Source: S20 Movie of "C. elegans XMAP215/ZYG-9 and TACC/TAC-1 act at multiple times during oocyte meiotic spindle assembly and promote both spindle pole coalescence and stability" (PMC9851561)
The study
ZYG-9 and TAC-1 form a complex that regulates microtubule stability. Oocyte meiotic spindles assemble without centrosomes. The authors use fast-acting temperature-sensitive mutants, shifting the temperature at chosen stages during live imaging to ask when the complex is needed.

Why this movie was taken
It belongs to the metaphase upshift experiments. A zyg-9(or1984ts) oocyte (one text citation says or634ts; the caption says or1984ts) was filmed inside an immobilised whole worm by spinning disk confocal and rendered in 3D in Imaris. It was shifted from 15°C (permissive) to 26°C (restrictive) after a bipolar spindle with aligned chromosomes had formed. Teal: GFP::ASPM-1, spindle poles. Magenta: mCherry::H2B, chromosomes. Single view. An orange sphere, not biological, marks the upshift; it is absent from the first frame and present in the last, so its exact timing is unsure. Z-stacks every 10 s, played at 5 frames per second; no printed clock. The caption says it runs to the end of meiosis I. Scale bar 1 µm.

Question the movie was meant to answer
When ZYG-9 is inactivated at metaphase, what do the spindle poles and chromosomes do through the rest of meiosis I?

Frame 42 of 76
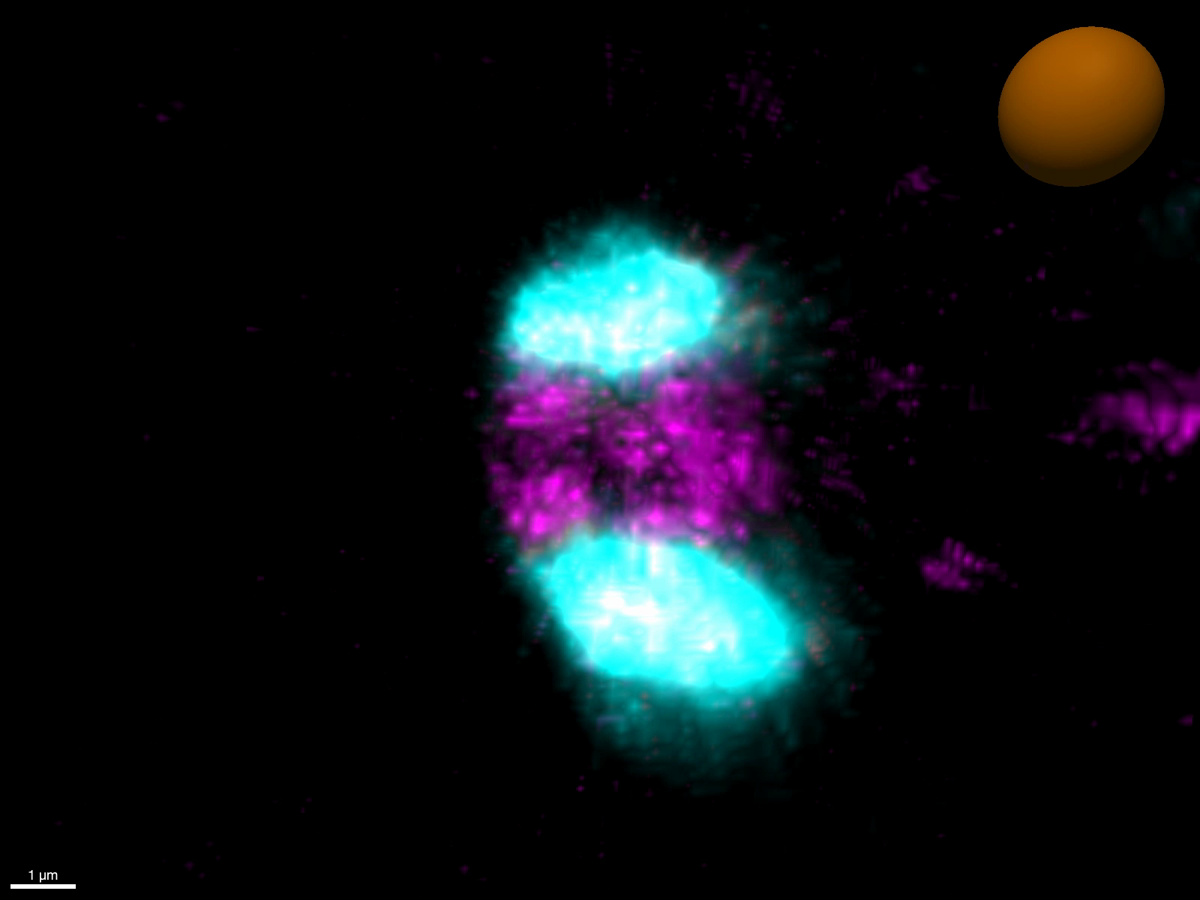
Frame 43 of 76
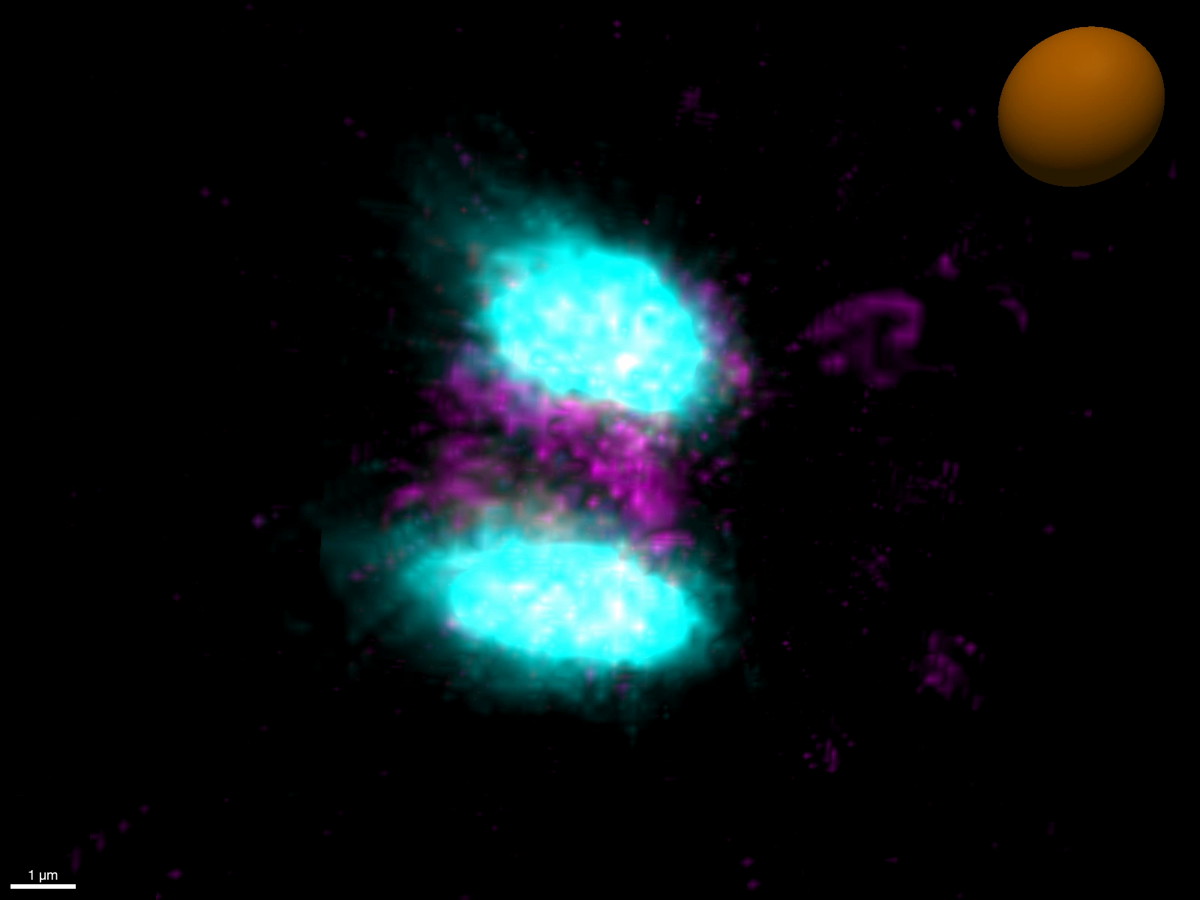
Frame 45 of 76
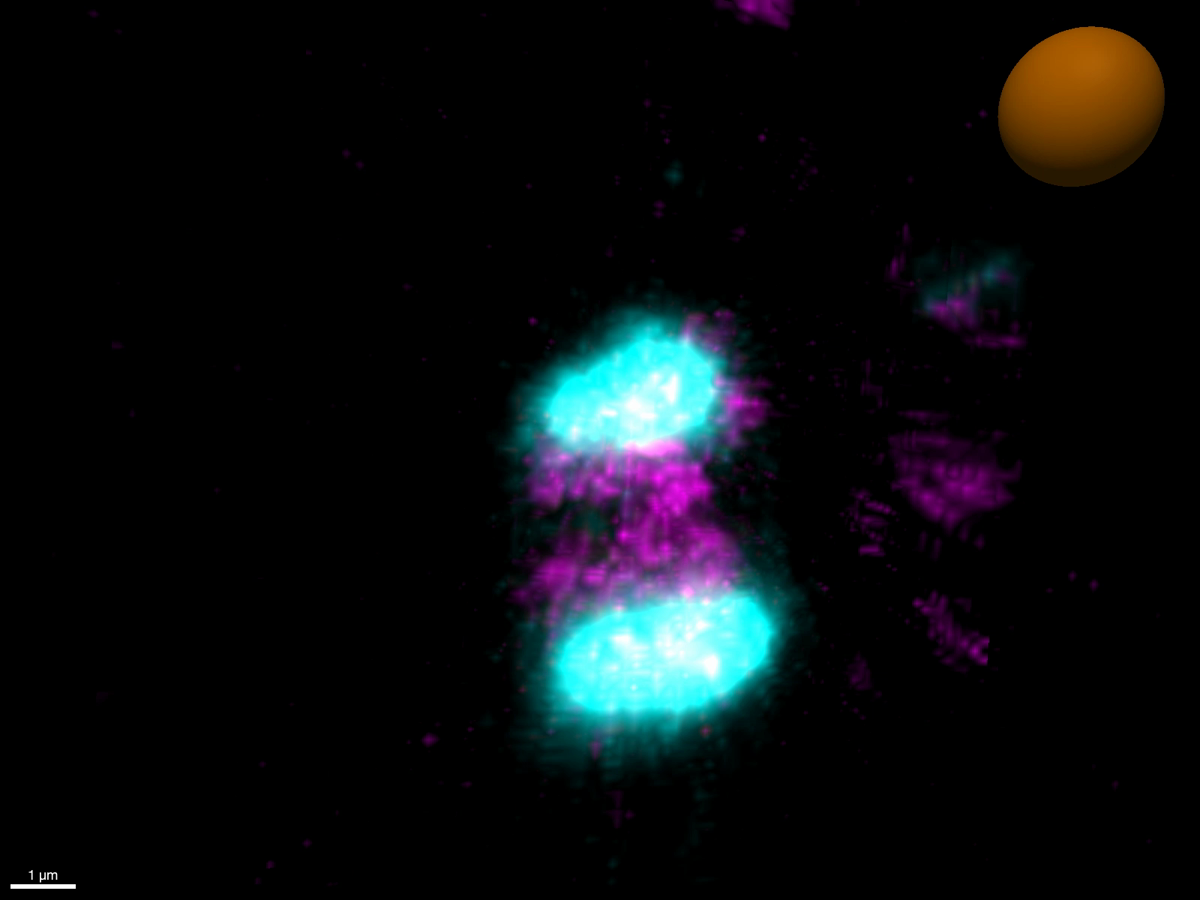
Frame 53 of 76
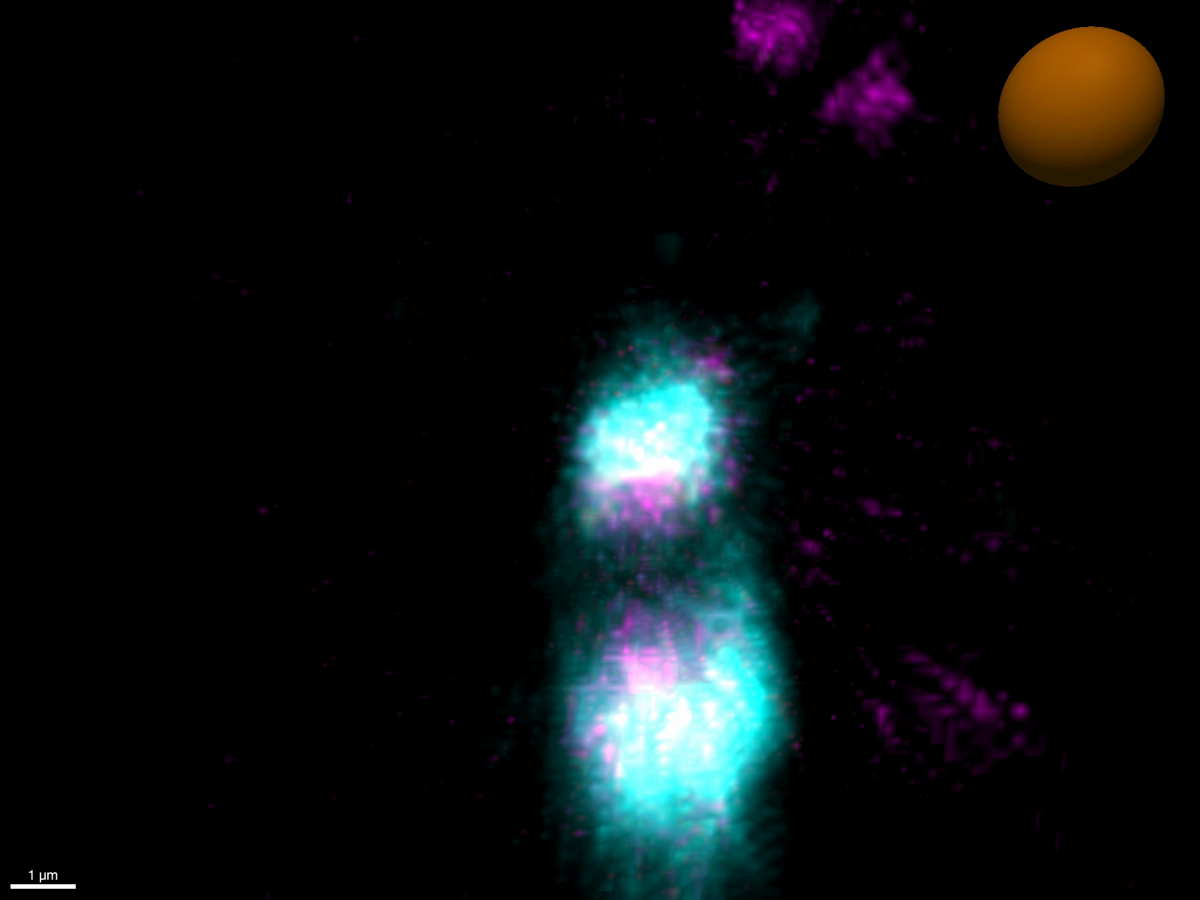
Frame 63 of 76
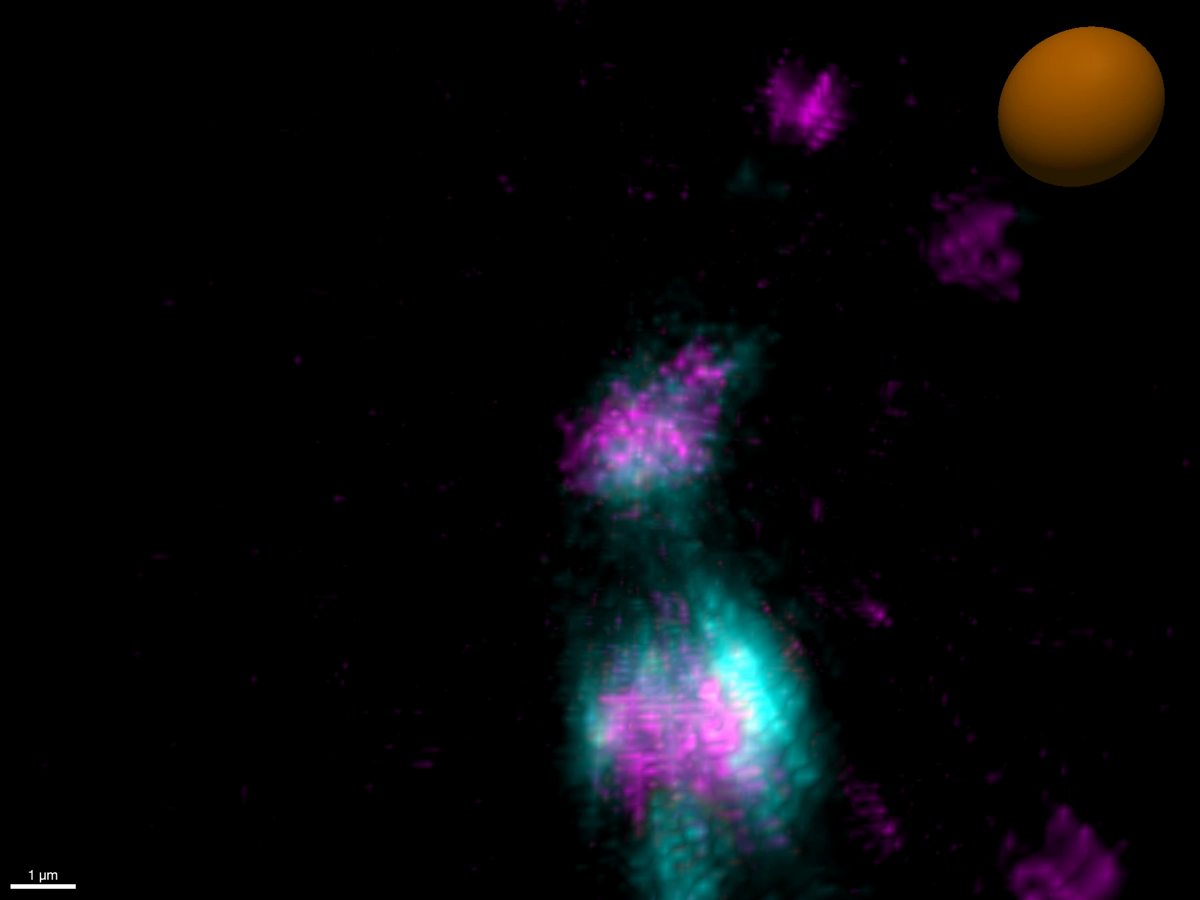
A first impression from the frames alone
Anaphase begins with a chromosome still outside the plate, and it is probably swept into the nearest set. In frames 42-54 an H2B strip or spot remains outside the pole while the main mass splits. By frames 61-63 it is a lobe touching the set, and by frame 70 the set is one smooth oval. The inference is that both homologs may go to one side, giving an unequal first division, and that visible misalignment did not block anaphase. Overlap in the view could imitate the merger, chromosomes cannot be counted, and delay cannot be judged without a control.

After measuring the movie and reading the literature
Stray chromosome pair joins one set in anaphase
In one worm egg that lost ZYG-9 at metaphase, a chromosome pair was still beside a spindle pole when the others began to separate and then appeared to blend into the nearest set, which the source paper already flags, but the image does not show that this set ended up larger.

Three tests the finding needs could not be run or came out against it. Joining in depth needs the 3D stack. Homolog fate needs a marked pair. The intensity test for a larger set went the wrong way. What follows concerns one oocyte.

After the upshift, one rod of H2B leaves the aligned chromosomes at about frame 14 and climbs past the right side of the upper pole. Where cleanly separate it carries 16-21% of the visible chromosome signal, as expected for one of six bivalents. It then lies outside the pole, and is still there at frames 40-46 as the spindle shortens and the main mass splits. So anaphase did begin with a chromosome pair outside the plate.

That it is swept into the nearest set is likely. Signal stays on the up-right flank of the upper set from frame 44 to about 71, with a dip at frame 47, while neighbouring sectors are nearly empty. The lobe shrinks into an oval whose long axis lies along it, and the lower set shows no such lobe. True contact is inferred.

An unequal division is not supported here. If both homologs joined the upper set it should be larger, about 7:5. On screen it is smaller, 0.68 of the lower set, in 9 of 9 late frames. The rendering rescales and saturates, and ratios in the control and in S22 also wander, so this leaves the outcome open. A flank column of H2B joins the two sets at frames 44-46, so one homolog may have gone each way.

Of three other mutant movies, one repeats the course: in S22 the stray becomes a lobe of the nearer set. S21 goes against it, the stray rejoining the plate. S19 cannot be traced, and the S1 control has no stray.

The paper already has the main point. S9B Fig marks this stray in this oocyte at anaphase, and the text says congression defects account for all unequal sets, citing this movie. Mean time to spindle shortening is 929 s in upshifted zyg-9(or1984ts) oocytes and 937 s in controls; that shows no general delay, but does not test whether a stray delays its own oocyte. Anaphase with uncongressed bivalents, and co-segregating homologs, were tracked in 4D in kinetochore-depleted oocytes (PMC10329006).

The observation is real, the mechanism and the unequal outcome are untested or unproven, and only a small descriptive detail is left as new.

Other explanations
1. The homologs split, one to each set, about 40%. For: a bright right-flank H2B column links both sets at frames 44-46; the upper set is not heavier. Against: no piece is seen leaving the stray for the lower set.
2. The bivalent rejoined the plate just before separation, about 18%. For: this happens in S21, and the flank signal dips at frame 47. Against: signal persists through frames 40-46, and the authors still mark it at 1030 s.
3. Overlap in the view, with the stray staying at another depth, about 10%. For: single view. Against: the lobe follows the set for over 20 frames and is absorbed into its long axis.
4. Background H2B bodies, under 5%. Against: the stray moves continuously with the pole.
5. Unequal first division (a possible outcome, not exclusive of the others), about 30%. For: the paper links unequal sets to congression defects. Against: intensity here points the other way.
6. A delay caused by the stray: untested. Group mean time to shortening is 929 s in upshifted zyg-9(or1984ts) and 937 s in control, but only 4 of 17 of those oocytes had strays.

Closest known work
Nearest: PMC9851561 (opened), the source; same oocyte, stray marked at anaphase, unequal sets attributed to congression loss. Left as new: only the description of the lobe being absorbed.
PMC10329006 (opened, passages): 4D tracking in C. elegans oocytes. After KNL-1 depletion anaphase proceeds with only 58.3% of chromosomes congressed, and some homologs co-segregate. Same outcome class, properly tracked; different perturbation.
PMC9757581 (opened, passages): acute ZYG-9 loss splits poles of pre-formed spindles, in metaphase-arrested oocytes, so it does not test anaphase.
PMC3898714 (abstract opening only): in mouse oocytes, misaligned bivalents do not affect the first division. Different animal.
PMC7577052 and PMC5412562 were not in the open collection.

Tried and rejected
Tested whether the nearer set is heavier: it is not on screen (0.68, 9 of 9 frames). The method is weak: the S1 control ratio wanders from 0.69 to 1.05 where both sets were segmented, and S22, with a visible lobe, runs from 0.89 at frame 76 through about 1.0-1.3 to 2.9 at frame 94 as its lower set dims. It therefore cannot detect or exclude a 7:5 split. Tested whether the lobe was noise: rejected. Checked for repeated frames: none found. Stray share after frame 21 not used, because thresholding broke up the plate and background bodies entered.

